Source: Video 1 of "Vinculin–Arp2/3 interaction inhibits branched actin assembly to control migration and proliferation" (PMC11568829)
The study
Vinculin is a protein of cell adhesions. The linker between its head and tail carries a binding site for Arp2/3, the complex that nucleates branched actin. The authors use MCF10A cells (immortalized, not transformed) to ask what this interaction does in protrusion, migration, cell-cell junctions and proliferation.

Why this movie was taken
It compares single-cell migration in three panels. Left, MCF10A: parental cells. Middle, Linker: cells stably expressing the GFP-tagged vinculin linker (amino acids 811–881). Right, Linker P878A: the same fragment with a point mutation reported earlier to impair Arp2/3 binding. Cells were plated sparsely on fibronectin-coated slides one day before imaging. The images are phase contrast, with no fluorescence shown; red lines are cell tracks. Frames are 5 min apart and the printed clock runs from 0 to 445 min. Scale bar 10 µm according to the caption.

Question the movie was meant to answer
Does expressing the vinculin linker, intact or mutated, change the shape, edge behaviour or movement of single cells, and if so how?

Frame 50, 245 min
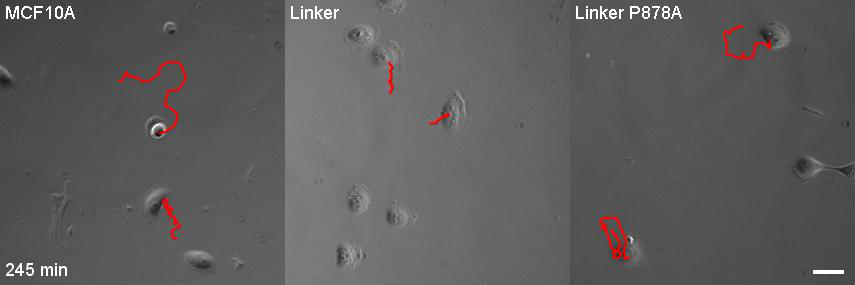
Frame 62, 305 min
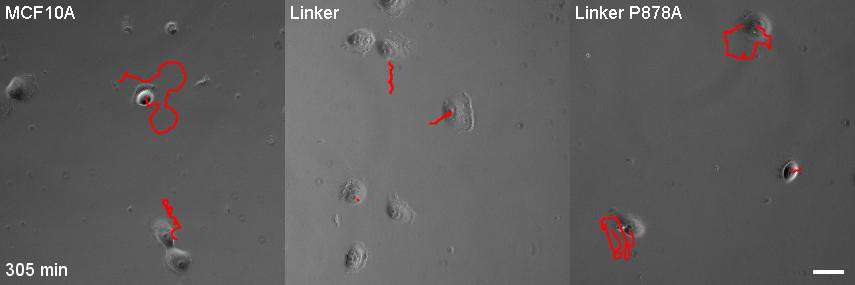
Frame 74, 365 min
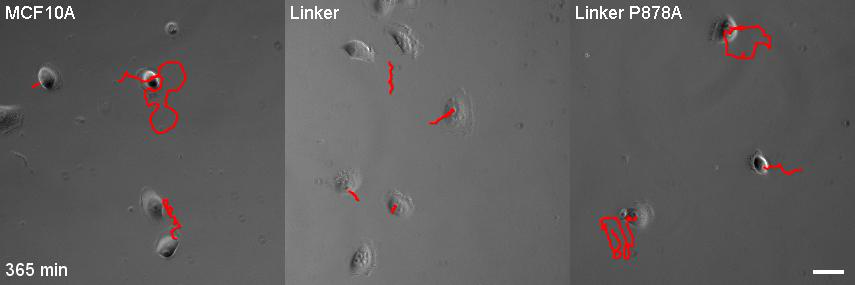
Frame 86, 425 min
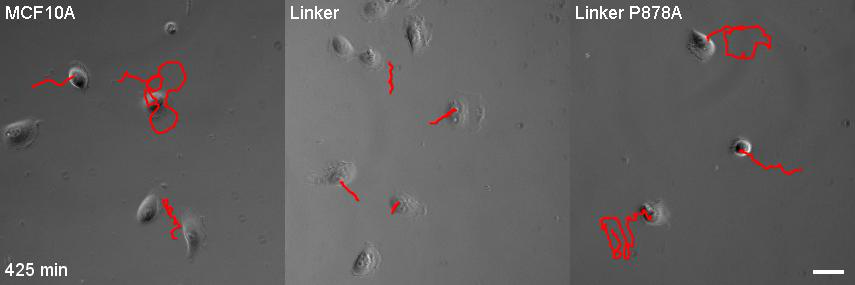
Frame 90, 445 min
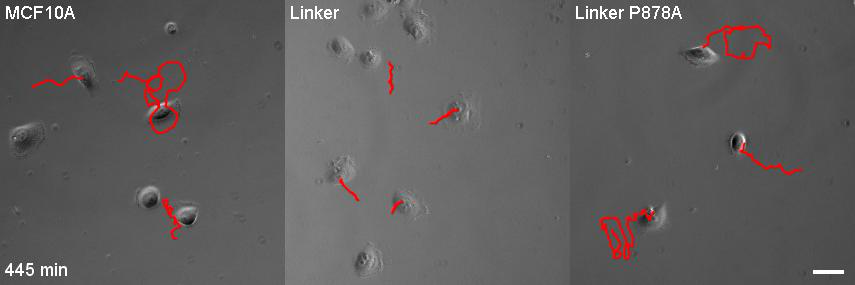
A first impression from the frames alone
Linker cell front extends, holds and retracts without bringing the body forward. Seen: front and body advance together for hours. The sheet then runs well beyond the body by about 305 min, holds, extends farther at about 395-420 min, and draws back by 445 min. The track barely lengthens, and the front stays on the same side. Known: travel needs maturing front adhesions, traction and rear release as well as Arp2/3-driven protrusion. Inference: the fragment may sustain branched actin without the vinculin head and tail that couple actin to integrins, so protrusion is made but not converted into traction. This could explain a slow cell that keeps its direction. The two excursions, roughly 100 min apart, may also reflect a slow load-and-fail cycle of the sheet.

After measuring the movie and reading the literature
A slow cell's front briefly outruns its body
One slow cell carrying a piece of the protein vinculin twice pushed its front edge ahead of its body and partly drew it back, but the body kept creeping forward, which fits the longer yet less efficient protrusions and slow movement that the paper already reports for such cells.

A crawling cell must push its front out, grip, and bring its body along. The first reader saw a linker cell whose front extended, held and withdrew without the body, and inferred protrusion without traction. First, what is missing or adverse: no actin, adhesion or force was recorded over these hours; no genotype comparison has more than one usable cell per group; and the body did move.

The excursions are real, two in one measured cell. The gap between front and track tip, near 21 px for four hours, reached 25-27 px at 290-330 min, recovered, peaked at 32 px at 410-420 min and was 23 px at the end (frames). A stable speck argues against drift.

The body paused only at about 240-300 min. It then advanced another 3-6 px by the rear edge and about 7 px by track tip, at perhaps half to three quarters of its earlier pace. Coupling measures disagree. Same-time correlations are near zero or negative, as the reader would expect. With the rear edge as marker, body steps follow front steps by 30 min (0.67); with the track tip the lead is only 0.20. I read this as delayed coupling, not as failure, but weakly.

Of two other linker cells examined, one ran a sheet out late and its track then moved the same way, by eye; the other kept front and rear in step, one of the reader's own refuting conditions. One parental cell in V3 had the same relative gap fluctuation (0.067) as the linker cell; one P878A cell had less (0.044) over a short stretch. These single cells, with differing markers, decide nothing about specificity. A 100-min cycle cannot be drawn from two events.

The paper supplies the background. Linker cells spread more and are more persistent, move at about 0.4 against 1.1 um/min, and make longer, faster protrusions with more actin assembly, more rearward flow and slightly lower efficiency. Less efficient use of protrusion is therefore already reported, over seconds. Endogenous vinculin is unchanged, and the authors exclude vinculin-Arp2/3 binding from the clutch, so the proposed mechanism is untested here and not favoured.

Uneven coordination of front and rear is known for cells on fibronectin (PMC4749554). What remains new is a small detail in one cell. Raw, track-free 24 h recordings with cells matched for area would settle it.

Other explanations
1. Poor traction from a weak clutch, the reader's idea (about 10%). Needs actin-flow, adhesion or traction data over the same excursions: not available. For: linker cells have about threefold rearward flow and lower protrusion efficiency (p=0.004) in the paper; low same-time front-body correlation. Against: endogenous vinculin, with head and tail, is unchanged; the efficiency drop is called slight; the authors exclude vinculin-Arp2/3 binding from the clutch because KI-P878A cells have normal flow; the body advances.

2. Slow load-and-fail cycle (about 5%). For: two excursions, about 100 min apart. Against: two events in 1 cell; the film ends 25 min after the second peak. Untestable here.

3. Drift, focus or edge-detection artefact (under 5%). For: false hits and isolated jumps. Against: the edge is plain by eye in frames 81-86; one speck is stable.

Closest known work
Nearest: PMC11568829, the source (opened). Same cells; protrusion more active but slightly less efficient, movement slow and persistent. Left as new: only the hour-scale front-to-body gap in one cell.
PMC4749554 (opened): human lung cancer cells on fibronectin migrate in a Continuous mode, outgrowth leading to retraction, or a Discontinuous mode with poor front-rear coordination. Same kind of behaviour; different cells, no vinculin fragment.
PMC3410878 (opened): PtK1 cells with H2O2 make wider, persistent protrusions with altered flow; discusses lower efficiency despite faster treadmilling under active cofilin. Different perturbation.
PMC6796858 (opened by keyword): MCF10A cortical branched actin; passages returned held no migration-speed data.
PMC8073056, PMC7407199, PMC2535565: abstracts only. A search for the linker itself returned only the source paper as relevant.

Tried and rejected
First edge detector failed on a structure at the window border. Automated comparison of 13 cells rejected: masks grow with the red track's compression blocks, and it found 0 of 83 'uncoupled windows' in the central cell where excursions are plain, so it fails its positive control. Its non-zero counts in other linker, P878A and parental cells are equally unusable. Kymograph of the lower right linker cell missed the cell, and a front-rear measurement of it failed (rear jumps onto the front); it is by eye only. In the untracked linker cell the front reading before about 265 min sits on a fixed speck at 368 px, so its 0.11 fluctuation is not used. P878A bottom cell: a bulge that withdraws at about 260-320 min would count against linker specificity, but the cell crosses the scan line, so it is left undecided. The V3 parental cell translates with its broad margin: not a parental case of full uncoupling.

